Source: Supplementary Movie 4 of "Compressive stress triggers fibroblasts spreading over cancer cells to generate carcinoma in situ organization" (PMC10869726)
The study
The authors enclose human colon cancer cells (HT29) and mouse fibroblasts (NIH3T3) together in hollow, permeable, elastic alginate shells, let them grow, and test how confinement and mechanical stress affect the arrangement of the two cell types.

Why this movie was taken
It follows cell dynamics at the onset of confluency, the stage when the growing cells fill the capsule. No drug or gene depletion is mentioned. Live two-photon imaging, single panel, maximal projection of a stack (Movie 3 is described as the equatorial slice version). Fibroblasts express GFP (green). The description says cancer cells are stained with the membrane dye FM 4-64 (red), but only green is visible in the first and last frames, so cancer cells may not be seen directly. The capsule wall is not labelled. The printed clock runs from 00:00 to 38:20 h over 116 frames, about 20 min apart. Scale bar 50 µm.

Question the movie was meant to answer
How do the fibroblasts move and arrange themselves over time in a capsule that is becoming full?

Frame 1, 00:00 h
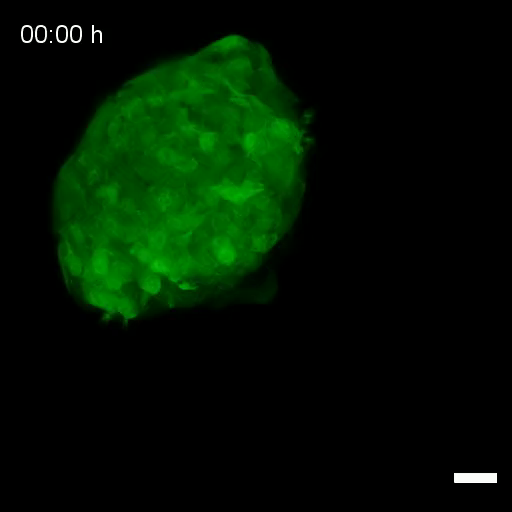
NIH3T3 fibroblasts and HT29 colon cancer cells share a hollow alginate shell whose roughly 20 nm pores pass nutrients while its elastic wall acts as a barrier [PMC8274916]. HT29 cells are epithelial and typically hold together through E-cadherin junctions; fibroblasts crawl by actin protrusion, pull with actomyosin, and build and grip matrix. Plain alginate has few integrin ligands, so a fibroblast's footholds are mostly other cells and deposited matrix, unless the shell is coated inside. Once growing cells fill the shell, the wall should push back, and the experiment asks how fibroblasts move and sort then.

At this starting point the two cell types are already segregated. The fibroblasts form one cohesive mass about 300 µm across, with rounded and angular cells and no common alignment. This projection shows only their GFP; the companion equatorial slice of the same capsule shows FM 4-64-stained HT29 cells packed tightly beside them, about equal in area. The dark region flanking the mass is therefore largely tumour tissue, not open space. The two populations together are about 440 µm across, with clefts in their outline where they meet, so the shell is probably not yet quite full. Fibroblasts extend short, spiky processes at two places near those junctions, where they can probe HT29 cells, the clefts or the wall.

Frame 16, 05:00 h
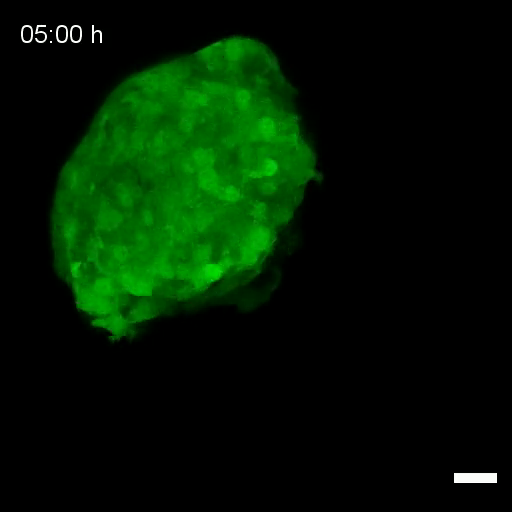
The fibroblasts are remodelling the mass cell by cell while its overall size and most of its outline hold (projected area rises only about 6%), so crawling and shape change outpace net growth over these 5 h. The bright, angular fibroblast in the interior loses its spread shape within about 3 h, and compact bright bodies occupy that region afterwards. Probably it retracted adhesions and moved among its neighbours; rounding for mitosis is possible, but no division can be followed.

At the margin, protrusion is intermittent. The lower cluster withdraws its first spikes and becomes blunt, then pushes out a cone between 02:40 and 03:20 that spreads into a ragged front by 05:00, roughly 20 µm beyond the starting edge. Such cycles fit actin-driven extension followed by actomyosin retraction where adhesion fails. On the opposite flank the edge bulges slightly and its spikes reappear at a different site. These active fronts face HT29 cells rather than empty lumen. In the companion equatorial slice, the cleft beside the lower cluster becomes shallower as both populations spread, so the remaining slack lies mainly there. The smooth outer side barely shifts.

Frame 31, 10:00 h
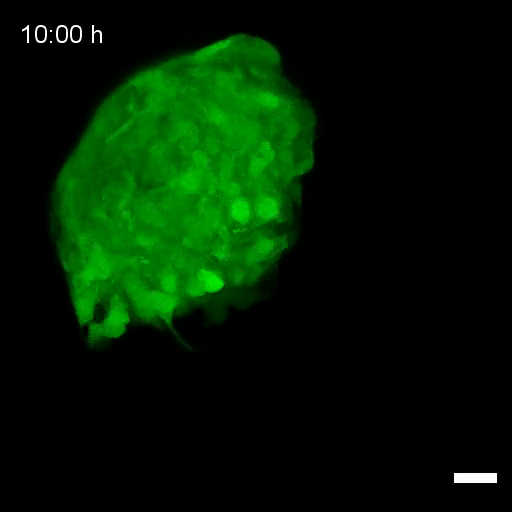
The fibroblasts loosen and spread at the lower margin while the mass as a whole hardly grows. The ragged front retracts into a row of rounded cells by 07:20, then gaps open between them, and by 09:20 one cell has sent out a thick, tapering process over the neighbouring HT29 tissue. By 10:00 that process has become a thread about 50 µm long while its tip has barely moved. The tip is therefore probably anchored, to HT29 cells, deposited matrix or the wall, while cytoplasm drains back toward the body. It resembles a retraction fibre under tension, or an active process at a thin stage. At the outer end of the same margin, the companion equatorial slice shows a fibroblast tip just starting to wedge between the HT29 cells and the aggregate's outer edge.

On the neighbouring flank, two bright round fibroblasts that touched at 07:20 shift roughly 25-35 µm and end about 30 µm apart. Two separate bodies were already side by side here before 05:00, so they are probably not daughters of a division in this interval. More spread cells now lie between them and the edge, over the formerly dim flap.

Beneath the smooth side, a few slender fibroblasts lie parallel to the edge, a first, tentative hint of alignment.

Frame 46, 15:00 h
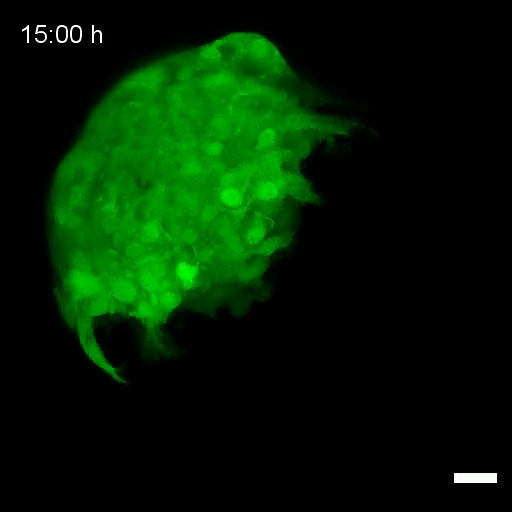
The fibroblasts now switch from local probing to long-range extension around and over the HT29 tissue. At the lower end of the smooth side, a thin process appears at 12:00, reaches about 75 µm beyond the mass by 12:40, then thickens into a streaked, curved band by 15:00, probably as cytoplasm or following cells fill the leader's track. In the companion equatorial slice a thin GFP layer lies outside the outermost HT29 cells here, so this band is slipping between tumour and outer boundary, presumably along the capsule's inner wall. On the opposite flank, wisps present from 11:40 surge between 14:00 and 15:00 into tapered strands, the longest about 70 µm beyond the earlier edge. These other arms overlie HT29 cells in projection yet do not appear inside the tumour in the slice, so they probably crawl over its surface above or below the equator. The clefts at the two junctions have largely filled, so the onset of spreading roughly coincides with confluency; that timing does not prove pressure causes it.

The thread between these sites refills and thickens by 11:40, then frays into a dim fan, so it stayed active. The two round fibroblasts stay rounded for all 5 h, too long for ordinary mitosis; weak adhesion inside the mass is likelier.

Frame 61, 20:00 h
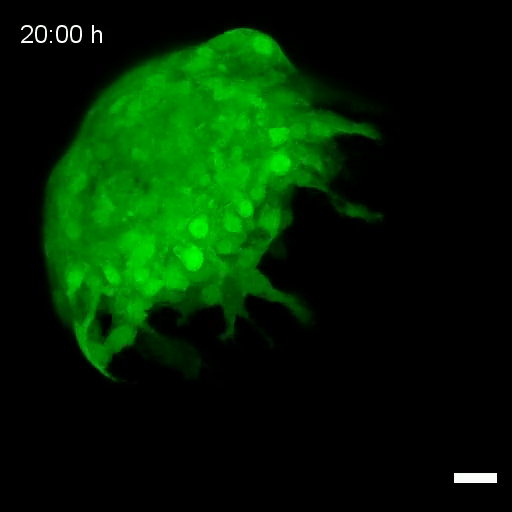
The fibroblasts now build several robust arms over the HT29 tissue instead of one leader advancing alone, and by 20:00 they overlie about 15% of the tumour's equatorial footprint, up from 7% at 15:00. The wall-hugging band gains no ground beyond its 15:00 tip. The neighbouring fan refills into a thick column by 17:20 and joins it, enclosing a gap that has narrowed by 20:00. Contact probably stabilises both arms, giving each a fibroblast foothold.

From the scalloped lower margin, a cone appears by 16:00, reaches about 60 µm beyond the earlier edge and widens into a branched base. On the opposite flank, the lower strand advances about 70 µm, mostly after 17:20, while the upper one partly withdraws after 18:20. Fine tips therefore still turn over while trunks persist, as expected if grip and traction select which survive. The companion equatorial slice shows HT29 cells filling the area under and between these arms, and it shows the band thickening at the rim between tumour and outer boundary.

The two rounded fibroblasts part in opposite directions, one covering about 40 µm between 16:40 and 18:20. That argues against passive drift of the whole mass; they probably squeeze between neighbours by contractility, or are dragged by them.

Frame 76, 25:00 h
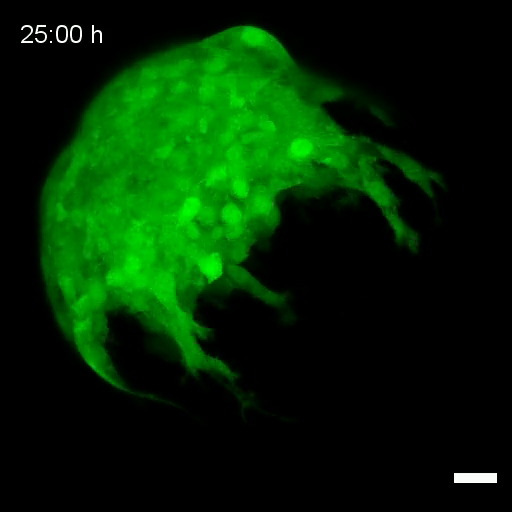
The fibroblasts are extending around the HT29 mass from both sides, and their own mass is becoming cup-shaped against it. In the companion equatorial slice, HT29 area has grown about 40% since 00:00 while fibroblast area is nearly unchanged, and the fibroblasts' thickest part is now thinning. The cup therefore combines their crawling with displacement by an enlarging tumour.

The flank strands advance about 55 and 100 µm while bending toward the lower margin. The wall-hugging band, stalled until about 21:40, sends a thin leader roughly 75-90 µm onward, and its earlier gap closes. Only this leader follows the outer rim. The flank tips lie some 35-75 µm inside the aggregate's equatorial outline, over HT29 cells, so they probably follow the curved tumour surface, either against the wall or beneath it. A first small GFP patch at the flank rim in the slice shows that some fibroblasts there already lie outside the tumour.

Several fine strands over the dim lower flap merge into a wedge by 24:00, then a thick forked trunk by 25:00. The neighbouring cone instead shortens about 25 µm, so some arms still lose grip. Between trunks, the margin forms smooth concave arcs, suggesting contractile tension between anchors.

A bright rounded fibroblast near that margin shifts about 25 µm and becomes pointed by 23:20, probably regaining adhesion.

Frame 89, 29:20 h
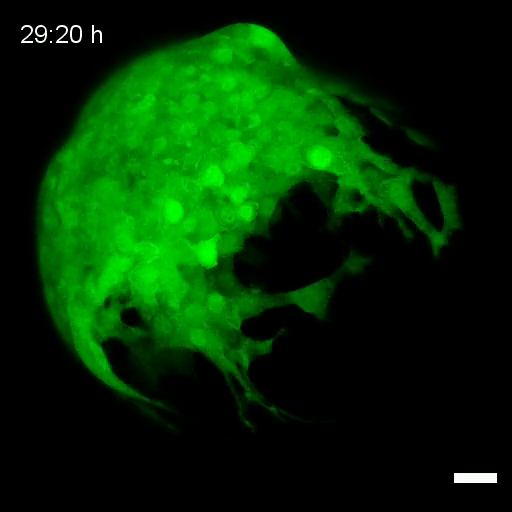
The fibroblasts are now covering the HT29 mass as a branching network, joining arms sideways as well as lengthening them, and the fraction of its footprint they overlie rises from about 22 to 35%. The cone that was losing ground becomes the fastest arm. It forks at 25:40, broadens, swings toward the opposite flank, and by 28:40 is a triangular cell with a leading process, about 110 µm from its 25:00 tip. Its smooth concave edge suggests tension between anchors. It lies well inside the aggregate's outline, and the companion equatorial slice shows only HT29 cells there, so it probably crosses the face of the tumour above or below the equator.

On the flank, strands widen and meet, enclosing a window by 28:00, while an outer strand gains about 50 µm. In the slice, GFP now forms a thin, patchy layer at this rim, outside the HT29 cells. Fine filaments along the scalloped inner edge from 25:40 to 28:00 could be filopodia or retraction fibres.

The lower trunk instead thins into several threads while its base spreads, so a thick trunk does not ensure a lasting one. The wall-hugging band's leader also falls back, though new links cross the gap behind it. Growth alone would not produce such turnover; adhesion and traction probably decide which arms survive.

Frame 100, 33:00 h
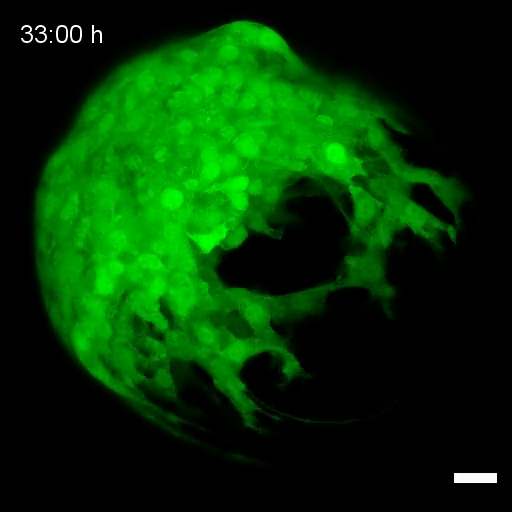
The fibroblasts now link their separate fronts, turning the cup's open mouth into a ring around a patch of still-uncovered HT29 tissue. The arm that had swung across the tumour meets the opposite flank through a thin strand at 30:40, which becomes a broad cellular bridge by 31:20. Its rear link stretches to threads at the same time, then refills by 33:00, suggesting that the leading cell pulled away while staying attached. Projection could make overlapping cells look joined, but this coordinated reshaping favours real contact. A small gap beside the bridge closes within about 1 h, yet the uncovered window stays roughly 150 µm long. The companion equatorial slice shows HT29 cells filling the region below it, so this is incomplete coverage of a solid mass rather than a lumen. By 33:00 fibroblasts overlie nearly half of the tumour's footprint.

Other fronts keep exploring. The wall-hugging band gains about 100 µm along the outer rim, reversing its retreat. The lower trunk's threads consolidate into a cone, while a fine process lengthens about 75 µm in an arc parallel to the rim but roughly 60 µm inside it, over HT29 cells, so the tumour surface is as likely a guide as the wall. Strands on the upper flank merge into a more continuous sheet, seen in the slice as a thin layer outside the tumour.

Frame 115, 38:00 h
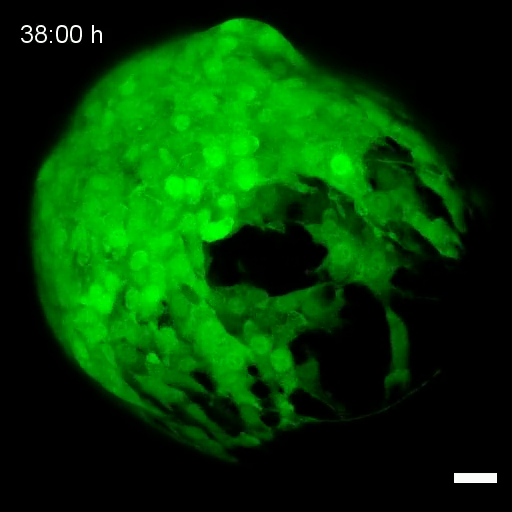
The fibroblasts now begin to cover the HT29 patch they had ringed, while their fronts nearly enclose a second one. The central window loses about 30% of its area, from roughly 10,000 to 7,000 µm², keeping most of its length but narrowing, because a dim, spread sheet advances from its upper edge and the opposite flank while the bridge edge barely moves. Crawling of flat cells therefore explains this better than symmetric purse-string contraction. The dimness suggests thin or deeper cells. The companion equatorial slice still shows HT29 cells filling the tissue below both windows, so fibroblasts are spreading over the tumour rather than infiltrating its equatorial interior.

From the bridge's far junction, a thread extends by 34:00, thickens and becomes a spindle-shaped cell by 38:00, about 85 µm on, trailing a narrow neck. Its forked end lies close to the fine curved process, itself about 60 µm longer; contact is unproven.

The wall-hugging band's faint leader falls back about 30 µm, but behind it followers form parallel spindles, the clearest alignment so far, probably guided by the curved boundary and by neighbours. Gaps reopening on the upper flank show that adhesion is still being renegotiated.

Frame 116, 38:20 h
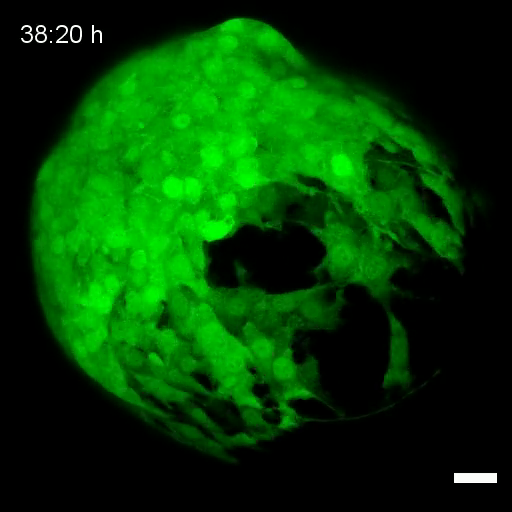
The fibroblasts keep their ring and both windows over the tumour almost unchanged over these last 20 min, so arrangement shifts over hours while single cells reshape within minutes. The spindle-shaped cell's forked end fills into a blunt, broad foot, probably as lamella and cytoplasm fill the space between its two prongs, while its trailing neck stays narrow. It still does not clearly touch the fine curved process, whose tip stays put. Beside that process, one fibroblast body shifts about 10 µm toward the lower margin and the arm ahead of it thickens, consistent with a body following its protrusion, though a single interval cannot prove it.

The movie therefore ends before the fibroblasts finish covering the HT29 mass, whose equatorial footprint they now overlie by about 65% in projection. Over 38 h they have changed from a compact mass beside the tumour into a thick crescent with a thin, perforated layer spreading from it. In the companion equatorial slice, the layer seen at the rim lies outside the HT29 cells, and fibroblast area is nearly constant while HT29 area has grown about 70%. Spreading by protrusion, attachment and retraction therefore accounts for the pattern better than fibroblast proliferation, though out-of-plane growth is unmeasured and whether wall pressure guides the cells remains unseen.

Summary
NIH3T3 fibroblasts extend processes by actin assembly, attach, pull by actomyosin contraction and release failed contacts. At 00:00 they form a compact mass about 300 µm across beside packed HT29 cells, which this GFP projection leaves dark but the equatorial slice of the same capsule (Movie 3) shows. Until about 10:00 the fibroblasts reshape and probe locally while the clefts between the two populations fill. From roughly 12:00 they send long processes around and over the tumour, and by 25:00 their mass is cup-shaped. Arms thicken, fork, retract and refill, so advance is a balance of gain and loss. By 31:20 a bridge makes a ring round an uncovered tumour patch, which flat cells then narrow, while spindles align near the rim. Fibroblasts overlie under 2% of the tumour's equatorial footprint at 00:00, 15% at 20:00 and 65% at 38:20. At the equator HT29 area grows about 70% while fibroblast area stays nearly constant, so fibroblasts redistribute more than they accumulate there; no fibroblast division was resolved.

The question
Largely answered for arrangement. The fibroblasts spread by collective but uneven crawling from a compact mass into a crescent with a thin, perforated layer over the HT29 mass. In Movie 3 the layer at the rim lies between tumour and outer boundary: fibroblasts occupy about 0.4 of the equatorial perimeter until 20:00 and 0.7 at 38:20, without appearing inside the tumour. Arms seen here within the outline therefore probably run over its surface above or below the equator. In another capsule, where the wall is visible (Movie 1), fibroblasts also end as a thin rim near it. After another shell is dissolved (Movie 2), fibroblasts withdraw and regroup into a compact mass within about 15 h, so the shell appears to be needed to keep them spread. None of these recordings measures pressure or separates it from wall contact or loss of free surface. Elsewhere, cancer-associated fibroblasts also enwrap tumour cells and actively compress them [PMC10618488]; compression is not tested here.

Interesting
1. The smooth side lies about 25 µm farther out at 38:20 than at 00:00. From 10:00 to the end all four sides of the aggregate move out by similar amounts and its equatorial diameter rises from about 460 to 515 µm, so this is expansion rather than drift. Confident in expansion; whether it stretches the shell or fills slack needs labelled alginate.

2. A process about 150 µm long stays narrow and smoothly curved at 38:20. Its middle lies roughly 55 µm inside the equatorial rim, over HT29 cells, so it may be a pioneer following the tumour surface or matrix upon it, or the wall away from the equator. Confident in shape, unsure of its guide; image fibronectin, HT29 membranes and depth together, then compare coated and uncoated shells.

3. Bright rounded fibroblasts persist among spread cells, some for hours. Weak adhesion, crowding or stress could explain this. One lone round cell at 33:00 becomes an adjacent pair by 38:20, but the pair's combined GFP is about 1.7 times the single cell's and the lobes part over hours, so a second cell emerging from beneath is likelier than division. Moderate confidence; track nuclei with histone and cell-cycle reporters, and add a death dye.

